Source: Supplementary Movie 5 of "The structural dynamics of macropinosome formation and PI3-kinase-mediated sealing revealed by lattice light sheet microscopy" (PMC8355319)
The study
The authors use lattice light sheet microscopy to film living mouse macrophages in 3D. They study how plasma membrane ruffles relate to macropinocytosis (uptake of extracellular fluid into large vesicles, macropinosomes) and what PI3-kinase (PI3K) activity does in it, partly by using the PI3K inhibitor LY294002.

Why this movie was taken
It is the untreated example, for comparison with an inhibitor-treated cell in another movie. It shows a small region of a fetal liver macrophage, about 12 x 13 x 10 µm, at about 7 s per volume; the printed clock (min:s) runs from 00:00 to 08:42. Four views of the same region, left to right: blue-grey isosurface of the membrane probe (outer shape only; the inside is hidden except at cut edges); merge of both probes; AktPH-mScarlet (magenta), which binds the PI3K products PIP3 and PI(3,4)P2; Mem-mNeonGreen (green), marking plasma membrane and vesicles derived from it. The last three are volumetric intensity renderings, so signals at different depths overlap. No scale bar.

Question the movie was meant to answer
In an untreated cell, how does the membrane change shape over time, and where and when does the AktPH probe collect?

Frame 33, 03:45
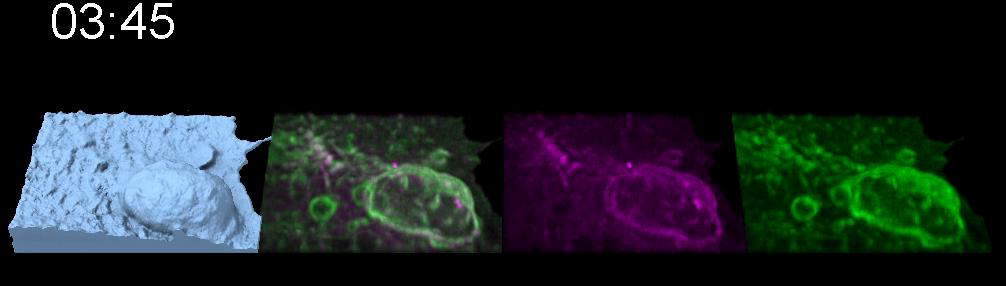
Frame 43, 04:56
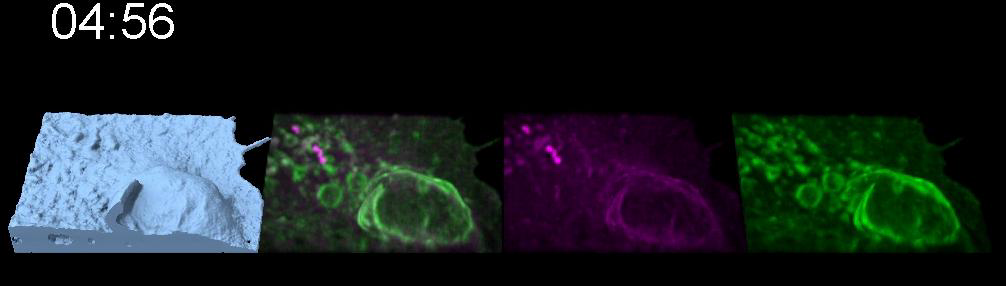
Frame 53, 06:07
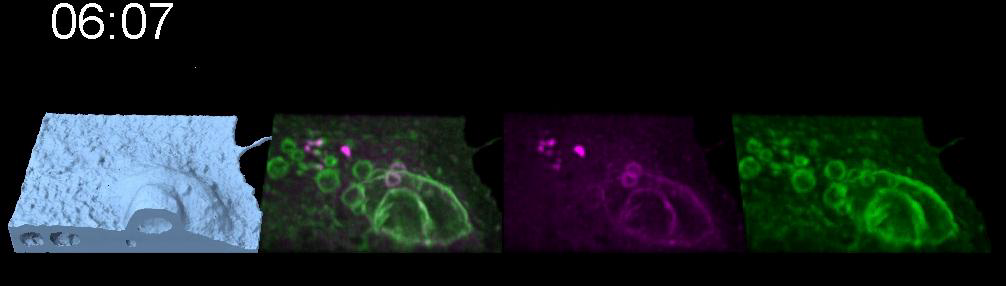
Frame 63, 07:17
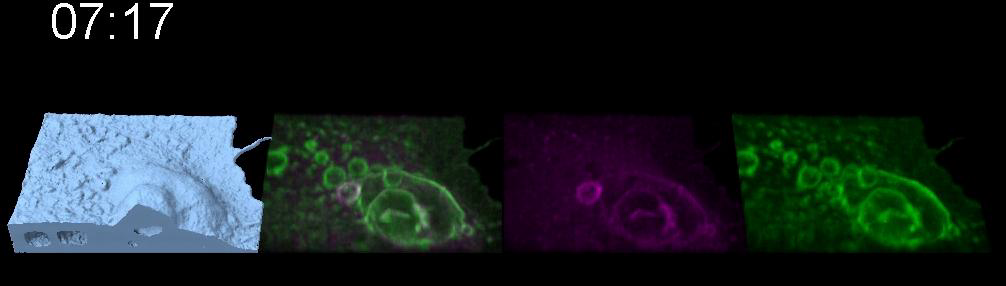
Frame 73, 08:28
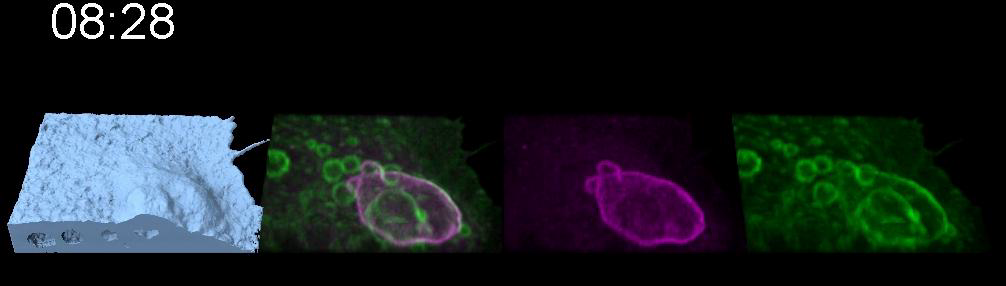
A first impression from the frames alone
PI3K products coat the whole large compartment about four and a half minutes after its mouth looks shut. Seen: the lip meets the base at about 03:31 and the mouth does not visibly reopen. AktPH on the outline first declines, stays low until about 07:53, then roughly doubles all round by 08:28 and is falling by 08:42. Mem-mNeonGreen barely changes and the surface only smooths, so extra membrane is a poor explanation. Known: recruitment after closure is the authors' reading, but a companion movie's legend gives a delay of about 12 s. Inference: either PI3K acts a second time on an already sealed macropinosome, or a small pore stays open for minutes and its sealing triggers the response. The second reading would make apparent closure a poor proxy for sealing in large cups.

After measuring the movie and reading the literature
A big drinking vesicle lights up minutes late
In one macrophage, one very large fluid-filled compartment looked shut, lost much of its lipid signal, and then over four minutes later was coated all round by the same signal in about 40 seconds, for a reason the movie cannot settle.

What is missing comes first: no fluid dye, no raw sections after 03:31 and no second event, so the cause of what follows is untested.

A macrophage folds a tall ruffle over itself like a breaking wave and traps a large pocket of medium. The roof meets the base at about 03:31. I followed that pocket's outline to the end (1 compartment, 1 cell). AktPH stands at 118 grey levels at apparent closure, sinks to about 64 by 07:46, then climbs to 123 by 08:28 and falls again, while the membrane probe stays flat (111 to 107) and cytosolic AktPH does not rise. Every sector rises together; baseline scatter is about 2. The observation is real, with 4.4 min from apparent closure to onset.

The first reader's account of the interval is incomplete. A second ruffle roofs over part of the dome by about 05:45. Supplementary Movie 1 is the same cell uncropped, offset by 25 frames. It shows a third flap folding over the pocket's front, intense AktPH at that spot, then collapse into a radial pucker. As the coat begins a bright neck-like spot lies there, and afterwards a thin stalk with a bulb joins the outline. The second cup's own ring never takes the coat.

I lean to late sealing, at about 40%: the last connection closes near 08:00 and the coat is the ordinary response. In Movies 3 and 8 the legends put the coat 12-14 s after closure, and one large compartment in Movie 3 stays dark for minutes. Several results go against it. No hole is visible, and Fig. 3c shows a closed oval at 03:31. The peak at 03:25-03:32 may be the normal closure response. The trace at the stalk shows no spike at onset, and side vesicles brighten before and with the coat. Published work puts the PIP3 spike before cup closure. A second PI3K burst (30%) and fusion with coated neighbours (20%) stay open. The late coat was seen in 0 of 4 independent movies opened.

The source prints both times in its legend and marks the coated compartment in Fig. 1c; Fig. 3 stops at 03:31, and in the passages read the delay is not discussed. The Supplementary Information PDF was not opened. The nearest known case is pulsing AktPH on neutrophil phagosomes thought to be unsealed; what remains new is one macropinosome example. A medium dye pulsed between 04:00 and 08:00 of such an event would separate late sealing from the rest.

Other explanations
(1) A second PI3K burst on an already sealed macropinosome (about 30%). For: an earlier peak at apparent closure, stable outline and area, no opening seen, all sectors rise together, membrane probe flat. Against: no second case in the movies opened; the single Movie 3 compartment stays dark. (2) Fusion with freshly coated neighbours or with the third cup's compartment brings in or triggers the lipid (about 20%). For: a neighbouring vesicle is AktPH-positive about 1 min earlier (lobe box 178 at Movie 1 frame 88 against 125-129 before), side lobes brighten in the same frames as the coat (129 to 214, frames 93-98) and merge into the outline by the last frame. Against: their membrane is small beside the large outline and no front spreading from them was resolved at 7 s per volume. (3) A different compartment overlapping in projection (about 7%). Against: the outer outline is followed continuously from 03:32 to 08:42, and the second cup's ring stays uncoated. (4) Display, bleaching or focus artefact (about 3%). Against: the cytosol falls and Mem is flat while the outline doubles.

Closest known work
Nearest: PMC12444860 (opened). In zebrafish neutrophils AktPH fades and returns in pulses on about 12% of phagosomes, minutes after uptake; the authors infer incomplete sealing with re-opening and re-closing, supported by dye entry in human neutrophils. Same: the reporter, a minutes-late return over the outline, and the same two rival readings. Different: phagosomes, repeated pulses, PI3K-gamma, and a dye test; here one macropinosome, one late coat, no dye. What is left as new is only the example: a single late, whole-outline coat on one large macrophage macropinosome, after further cups closed beside it. PMC4310286 (opened): the PIP3 spike peaks 20 s after ruffle closure and PI(3,4)P2 rises at cup closure, so the two closures are separate steps; no delay of minutes seen in the passages read. PMC8355319 (source, opened): post closure recruitment as a rule. PMC7614961 and PMC7616836 (search abstracts only): cup shaping and closure in Dictyostelium.

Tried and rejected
Bleaching, saturation and repeated frames as causes of the rise: rejected. First green-panel registration in a check hit its search limit, so both probes were re-measured in the merge panel. A travelling front from one side: sectors rise nearly together, none resolved at 7 s. Mouth hidden beyond the crop: checked in uncropped Movie 1; no visible hole after 06:29 there, but more flaps form at the front. Movie 1 as a replicate: rejected, it is the same recording; for the same reason its 10:58 to 11:19 interval (21 s) cannot be used as an independent closure-to-coat delay. A spike at the stalk that starts the coat: the fixed-box trace does not show one; the box mixes flaps and stalk, so the stalk is described from images only and remains weak evidence. Delay against compartment size: not testable, only one compartment with a dated closure and late coat.

